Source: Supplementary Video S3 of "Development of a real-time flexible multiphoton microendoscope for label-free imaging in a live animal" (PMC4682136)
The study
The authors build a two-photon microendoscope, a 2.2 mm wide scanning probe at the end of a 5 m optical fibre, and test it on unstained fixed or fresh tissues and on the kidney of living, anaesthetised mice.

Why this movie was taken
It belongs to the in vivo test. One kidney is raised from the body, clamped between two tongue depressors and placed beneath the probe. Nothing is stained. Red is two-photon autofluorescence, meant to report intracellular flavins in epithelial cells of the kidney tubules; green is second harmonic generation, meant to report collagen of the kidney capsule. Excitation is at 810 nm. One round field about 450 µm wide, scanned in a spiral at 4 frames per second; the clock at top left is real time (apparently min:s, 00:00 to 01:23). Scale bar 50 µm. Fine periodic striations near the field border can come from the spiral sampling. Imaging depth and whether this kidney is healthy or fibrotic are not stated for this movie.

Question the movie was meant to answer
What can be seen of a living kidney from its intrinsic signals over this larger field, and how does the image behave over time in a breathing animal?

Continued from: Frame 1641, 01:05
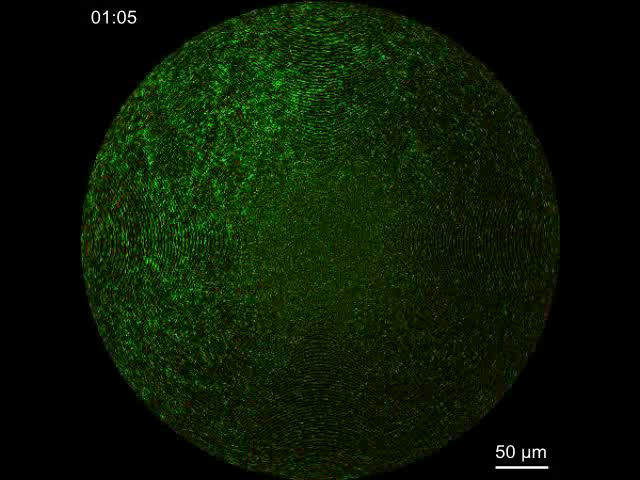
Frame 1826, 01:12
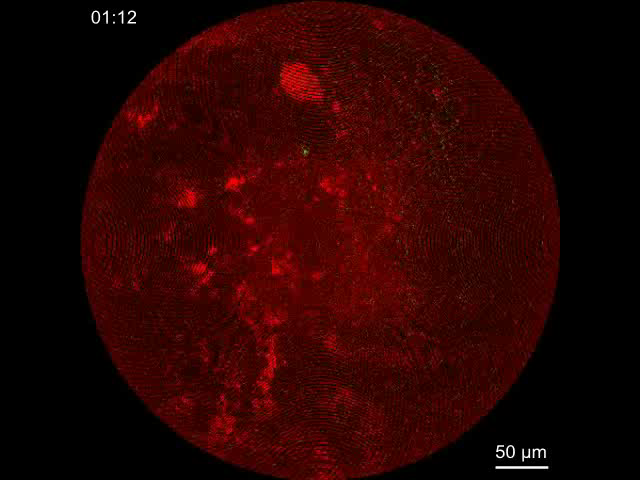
The probe's focus has passed through the capsule into the tubules, completing the capsule-then-epithelium order and strengthening my view that the focus came from outside the kidney after 01:04. Tubular epithelium shows through the collagen by 01:06, first on the side where the capsule appeared, and by 01:08 collagen has gone and tubules fill the field. Coarsely beaded walls lie opposite a smoother, dimmer tubule bending like a hook. These may be different nephron segments, or one kind cut at different depths by the tilted plane.

By 01:10 the layer of 00:52–00:53 has returned in nearly the same place, as expected of a sinking focus. Late in 01:10, within about one scan, it is replaced by scattered foci, one beaded strand and a smooth oval body about 40 µm across, which then stay nearly unchanged to 01:12. A small harmonic spot, perhaps interstitial collagen, is present on both sides of this switch in almost the same place, so the plane probably went deeper with little sideways slip, though one landmark cannot prove it. The oval could be an obliquely cut tubule packed with lysosomal pigment.

Autofluorescence rises even in the gaps, suggesting higher gain or laser power, or out-of-focus light, rather than flavin oxidation.

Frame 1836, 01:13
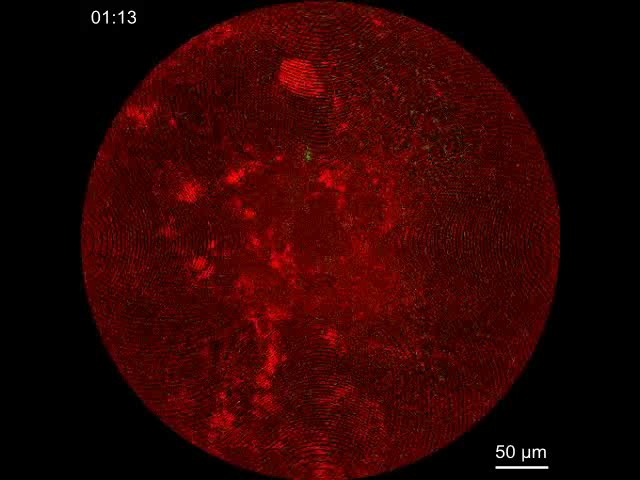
The cortex stays at essentially the same depth, making a small excursion and starting back within about one scan. The compact autofluorescent foci shift by several micrometres and the oval body by up to about 15 µm; a scan later most of one component of the shift has been undone and the rest remains. Meanwhile the oval becomes dimmer and more mottled, then smooth again. A breath moving the clamped kidney would fit, since the brief jerks seen since 00:02 mostly went the same way, but one excursion cannot prove it.

Diffuse autofluorescence between the structures collapses and returns over the same interval, while the foci and beaded strand remain clear. Tubule flavins are unlikely to be reduced and reoxidised this fast, with the change spread into seemingly empty gaps. The small harmonic spot persists, which argues against the general change in laser power I allowed at 01:12. Stray light or a changed gain or offset in the autofluorescence channel is likelier, though out-of-focus light remains possible.

The oval's mottling suggests granular contents, consistent with lysosomal pigment in an obliquely cut tubule, but its identity remains open.

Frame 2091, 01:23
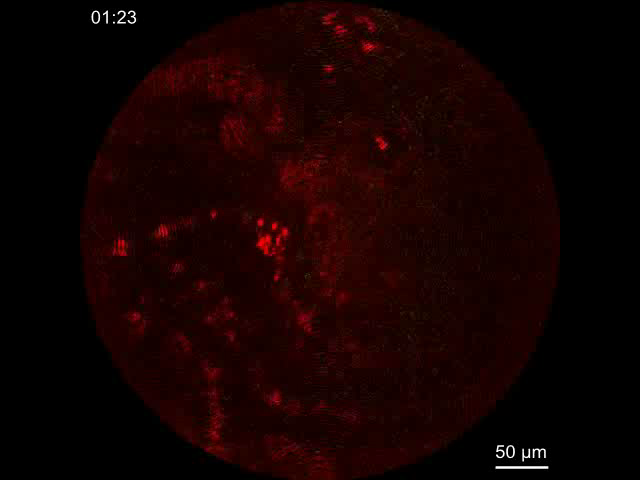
The cortex now slides mainly sideways, while the focus stays near one tubule layer. The same foci and beaded strand shift together by about 65 µm by 01:15, then about 75 µm at right angles by 01:18, and about 120 µm back by 01:20. Because the cells keep their spacing, this is whole-tissue displacement. Steps this large along different axes fit repositioning or slips better than breathing. From 01:20 to 01:23 the tissue mostly holds within a few micrometres, but it shifts briefly by up to 20 µm late in 01:20, and at 01:22 it is thrown tens of micrometres out of place for about half a second, its central structures smeared into streaks, before returning. The streaks show movement during a scan; a deep breath or a knock would fit.

A beaded arch brightens at 01:18, and the oval dims and mottles, so depth also shifts slightly. Diffuse autofluorescence falls overall but jumps up to about threefold from scan to scan, while the foci keep a similar brightness above it. That fits changing background or detector offset, not changing flavin.

One cluster about 35 µm across resolves into roughly ten puncta of about 5 µm. These are probably lysosomes or lipofuscin in tubule cells, though a pigment-laden macrophage is possible.

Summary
Mouse kidney cortex packs coiled tubules under a thin collagen capsule. Their epithelial cells reclaim filtrate solutes using dense mitochondria, whose oxidised flavins, probably with lysosomal pigment, make them autofluoresce; capsular collagen gives the harmonic signal. Over 83 seconds the visible changes came mainly from tissue or focus displacement, not metabolism, and on three scales. Brief jerks of about 20–30 µm, mostly in one direction and lasting about one scan, recurred near multiples of 0.8–0.9 s, so they are probably breaths at roughly 70 a minute. Slower excursions of seconds carried the focus between capsule and deep tubules. Larger sideways slides, up to about 190 µm, brought new patches at 00:26, 00:43–00:46, 00:50 and 01:14–01:20.

Tissue was lost four times. At 00:03–00:05 and 00:31 the tubule layers faded and returned in reverse order, so the focus had gone too deep. At 00:14 and 01:04 a collagen sheet crossed just before the loss, faint harmonic signal stayed on one side, and the capsule returned first, so the focus had lifted out.

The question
Partly. Without stain, the movie shows granular tubular epithelium (00:42, 01:01), resolves several-micrometre puncta (01:23) and detects the capsule as a separate layer (00:15, 01:05). It does not clearly show single collagen fibres, brush border, single mitochondria, blood flow or a glomerulus, and lumens cannot be told securely from capillaries.

Over time the image is intermittent: steady for seconds between jerks, then shifting in depth or sideways, or lost. The jerk rhythm is clearest from 00:15 to 00:31 and weaker later; four scans a second sample it sparsely. Abdominal organs are known to be displaced rhythmically by breathing [PMC10164931]. The losses outlast one jerk, so refocusing, repositioning or slips are likelier causes. Autofluorescence therefore cannot be read as flavin redox here, nor can health or fibrosis be judged.

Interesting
First, compact foci and a punctate cluster keep their spacing from 01:15 to 01:23 while the tissue slides, which excludes passing blood cells. They are probably lysosomes or lipofuscin in tubule cells, though resident macrophages remain possible (persistence over those seconds: high confidence; identity: low). The opening scan shows the same group, but the second scan shows an unrelated patch, so it may be out of sequence and cannot prove persistence through the recording. Emission spectra, fluorescence lifetime, a lysosomal dye or macrophage-reporter mice would identify the foci.

Second, coarsely beaded walls lie beside smoother, dimmer tubules (01:01, 01:08), and a beaded ring about 65 µm across surrounds a dark core (00:52, 00:58). The walls could be different nephron segments or one segment cut at different depths; the ring could be a wide lumen or a tubule looping round a vessel (low to moderate confidence). Depth stacks, a filtered dye and segment-specific staining would tell.

Third, compact foci lie at capsule depth in two separate patches (00:13–00:16 and 00:35–00:38). Some later merge into epithelium, so they may be tubule tops, but others could be subcapsular macrophages (low confidence). Stabilised depth stacks in macrophage-reporter mice would place them relative to the capsule.

